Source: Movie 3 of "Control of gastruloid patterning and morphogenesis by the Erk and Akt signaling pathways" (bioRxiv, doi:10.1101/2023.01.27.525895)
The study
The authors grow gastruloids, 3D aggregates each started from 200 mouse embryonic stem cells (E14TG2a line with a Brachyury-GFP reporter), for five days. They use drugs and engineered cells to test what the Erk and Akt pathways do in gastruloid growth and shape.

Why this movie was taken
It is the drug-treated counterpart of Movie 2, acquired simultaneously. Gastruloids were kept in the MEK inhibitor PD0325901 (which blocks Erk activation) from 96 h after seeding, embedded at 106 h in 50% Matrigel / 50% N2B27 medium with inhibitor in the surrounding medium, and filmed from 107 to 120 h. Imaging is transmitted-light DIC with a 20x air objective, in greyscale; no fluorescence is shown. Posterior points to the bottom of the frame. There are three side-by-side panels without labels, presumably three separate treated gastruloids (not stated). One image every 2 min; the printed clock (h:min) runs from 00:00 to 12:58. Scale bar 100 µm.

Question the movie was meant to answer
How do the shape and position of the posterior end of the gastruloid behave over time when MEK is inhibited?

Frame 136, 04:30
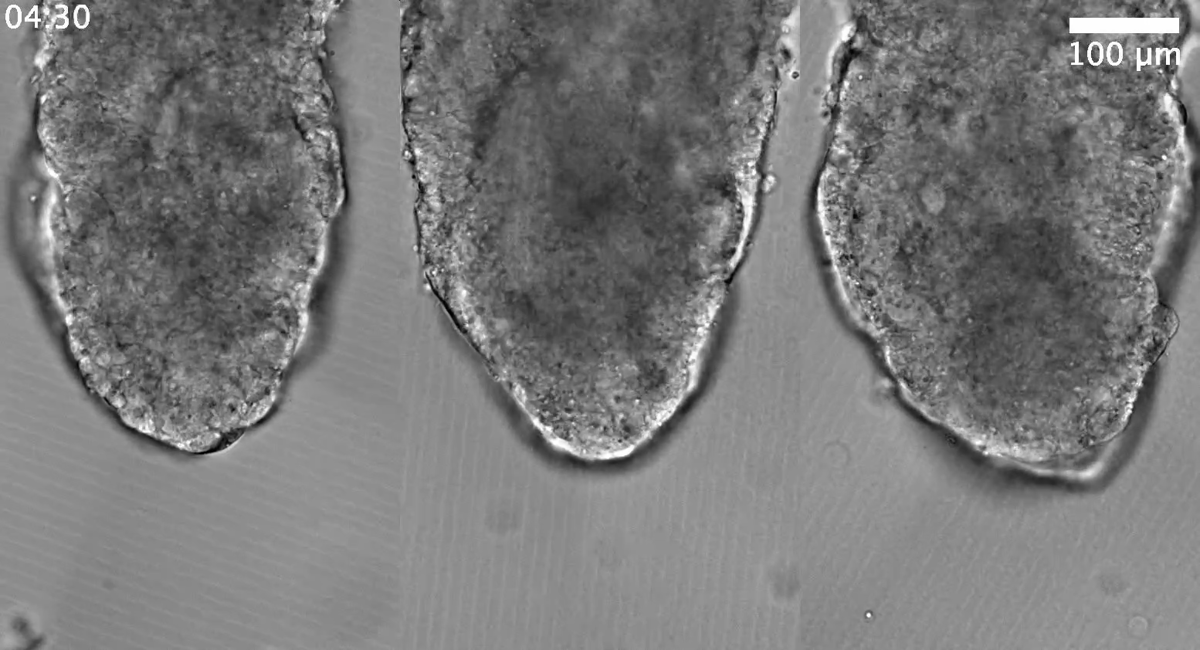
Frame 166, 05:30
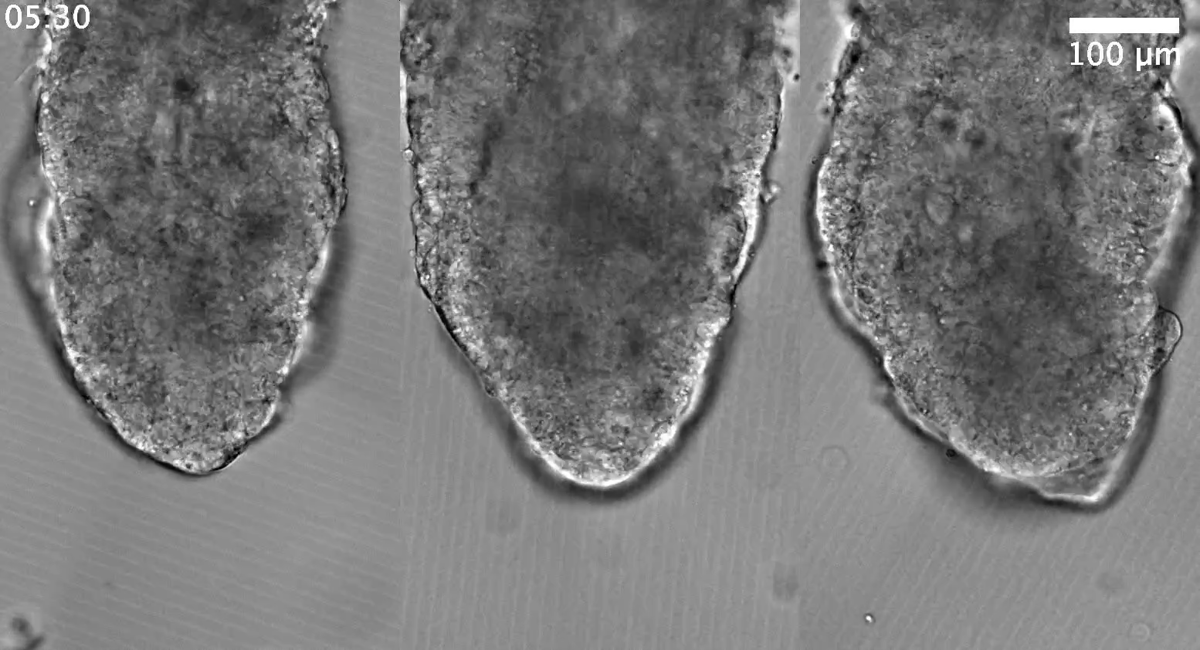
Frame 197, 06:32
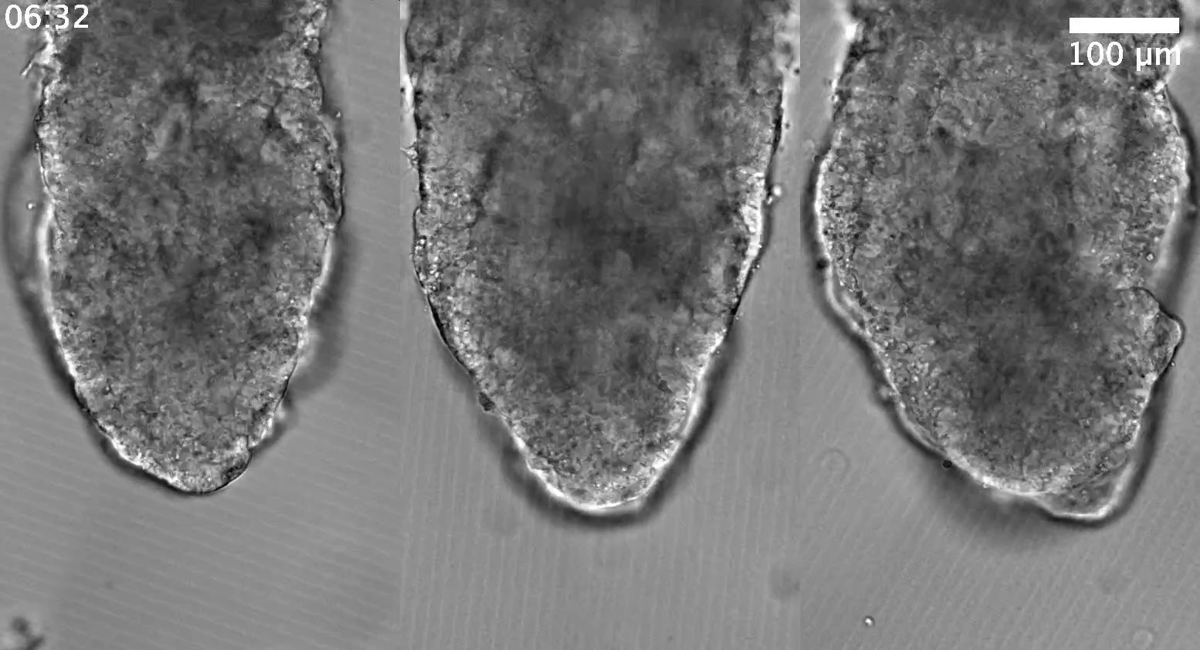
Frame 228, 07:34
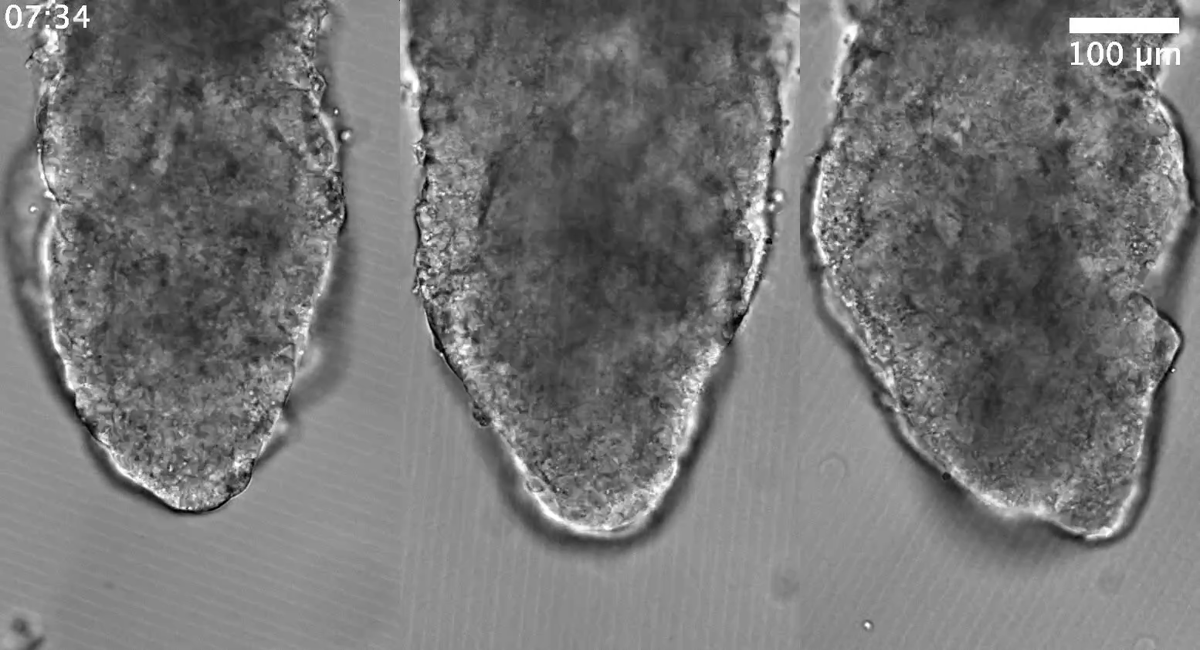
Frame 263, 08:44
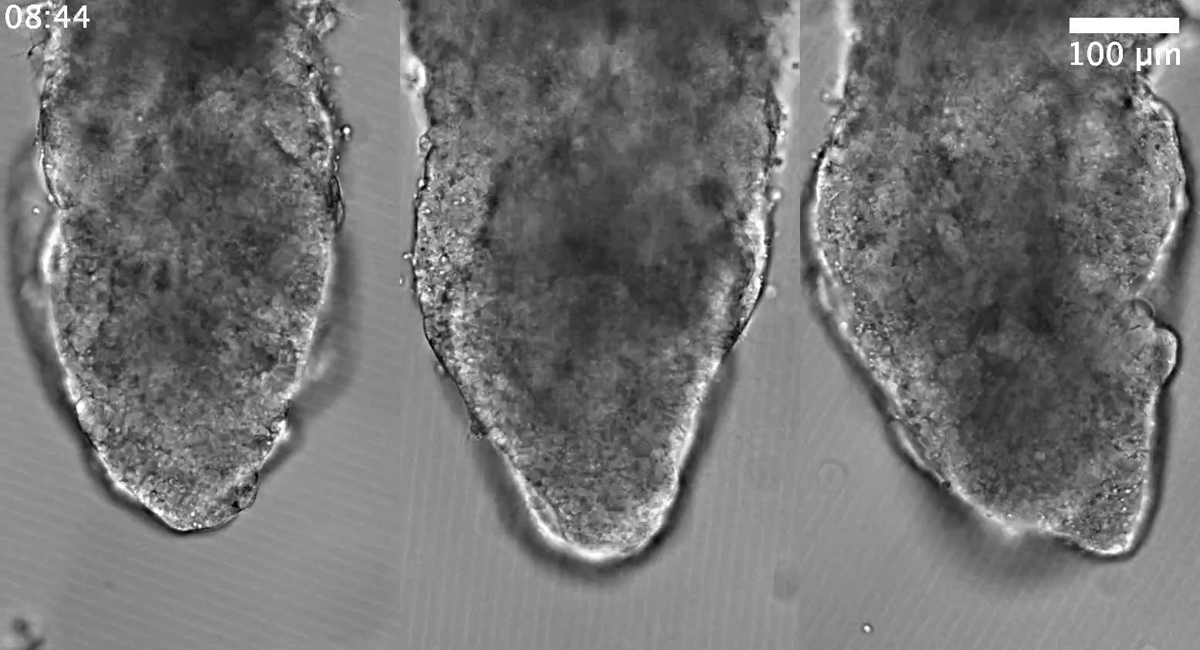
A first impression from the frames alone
One posterior end becomes two: a side lobe buds while the original axial end keeps advancing out of focus. Seen: the blunt tip becomes lopsided and gains a translucent corner by about 05:30. That corner fills with textured tissue and becomes a lobe set off by clefts. From about 09:52 a blurred rounded dome is obvious beyond the sharp edge on the original axis, and by 12:58 it reaches at least as far posteriorly as the lobe, while the lobe widens and shifts sideways. Inference: the organising end may be splitting (an early bifurcation), or tissue may be herniating through a weak spot in its surface or in the gel. Known: gastruloids sometimes form more than one Brachyury-positive pole, but a late split of an established single end under MEK inhibition would be worth knowing about. One of three treated samples is too few to blame the drug.

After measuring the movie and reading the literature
Side lobe beside a blurred main tip
In one of three drug-treated gastruloids a small lobe pushes out diagonally from the flank of the tail end while the original end keeps advancing outside the focal plane; the paper's figure outlines the lobe as the tail tip.

Two decisive tests cannot be run here: a Brachyury image to say which end is posterior, and a z-stack to say where lobe and dome join. What follows describes one gastruloid of three treated ones; none of three controls shows the same pair.

The picture the first reader described is there. A slightly defocused band runs ahead of the sharp rim from about frame 60-125. Its right part becomes a translucent corner, then textured tissue by about frame 228, and ends as a lobe with clefts and loose surface cells. Drift and splices do not explain it. The lobe is more than a change of focus: its tissue moves sideways at 8.3-8.8 µm/h, while eleven other tip flanks move sideways at no more than 3.3 µm/h, about the noise in empty gel.

The blurred dome on the original axis is more ordinary. It starts earlier than reported, at about frame 100-136, and its front was already ahead of the lobe at frame 197, though blur exaggerates this. The control right-hand gastruloid in Movie 2 develops the same blurred lead, about 42 µm at frame 263 against about 52 µm here, with no comparable lobe. A tip growing out of the focal plane would do this.

My best reading, inferred and about 60% likely, is one main end leaving the focal plane and a minor flank outgrowth into the gel. Some measurements speak against it. The axis slows late: the dome core moves about 12 µm/h and axial tissue 7-8 µm/h, and the lobe then advances posteriorly about as fast as the axis, as two comparable ends would. A true late split stays possible.

The source text found by keyword does not describe the lobe, but Fig S5B shows this frame. Its dotted 'posterior pole' goes round the lobe and leaves out the dome. One of the three treated values behind 'more pointed' therefore probably describes the lobe; which dot it is, the paper does not say. Dots read by eye give p = 0.0147; dropping any one treated dot gives 0.020-0.053. The middle treated gastruloid still narrows plainly, so the claim is weakened, not overturned.

Multiple ends are known. The authors mention them in a small fraction of aggregates, and Matrigel embedding at 96 h gives multipolar shapes by 120 h (PMC12516319). What is left as new is only the late timing on an elongated end, in one sample, and three against three cannot implicate the drug. The next step is a Brachyury-GFP z-stack through lobe and dome, blind lobe counts with and without drug and Matrigel, and curvature remeasured on projected outlines.

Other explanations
1. True late bifurcation into two posterior poles: about 20%. For: begins at the tip, lasts over 8 h, similar late posterior speeds, strong sideways flow; Matrigel embedding can give multipolar shapes. Against: no marker; loose granular lobe; in a check embedding was at 96 h, not 106 h; n = 1 of 3.
2. One continuous irregular tip cut obliquely by the focal plane, no separate lobe: about 10%. For: the early defocused band spans most of the tip. Against: clefts, and lateral flow above all 11 other flanks.
3. Herniation through a weak spot, or cell shedding or death, as a distinct cause: about 10%. For: loose bright granules and surface cells. Against: no rupture seen.
MEK inhibition as the cause: untestable with 3 against 3 gastruloids (1 large and 1 small lobe against 0).

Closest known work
Nearest: PMC12516319 (opened, passages). Mouse gastruloids embedded in Matrigel at 96 h show 'pronounced multipolar morphologies by 120 h', unlike those in inert gel. Same: Matrigel, 120 h end point, several ends. Different: embedded 10 h earlier, no MEK inhibitor in the passages read, no time-lapse of an established tip gaining a lobe. Left as new: only the late timing (about 110-113 h) on an already elongated end, in one gastruloid.
PMC13752376 (opened, passages): laminin gives several Brachyury-positive streams; Matrigel gave a morphology like fibronectin and collagens, which show a single elongating pole. Different: plated culture, early poles.
PMC5702072 (opened, passages): early long Chi exposure gives multiple poles; Nodal mutants form bulbous protrusions. Different: early signalling change, not a late lobe.
PMC10866519 (not opened; abstract only): shapes of elongating gastruloids from crawling and differential adhesion.
The source preprint itself reports rare multiple posterior domains.

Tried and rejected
Drift or splicing: rejected. Dome as evidence of splitting: weakened, since the control right panel has the same kind of leading blurred front; a smaller lead also appears in the middle treated and left control panels. Dome catching up only late: not supported, the halo led the lobe by frame 197, with blur caveat. Lobe as pure refocusing: disfavoured by PIV with other-flank and empty-gel controls; the first PIV had no such control and used 48 px windows that mix in edges. Claim that the axial end keeps ordinary speed throughout: dropped, as the dome core (about 12 µm/h) and axial tissue (7-8 µm/h) are slower late. Lobe-tip and sharpness tracking failed. Low-threshold halo fronts leak into gel texture late. Searches for a late split of an established gastruloid end found none, in titles and abstracts only.

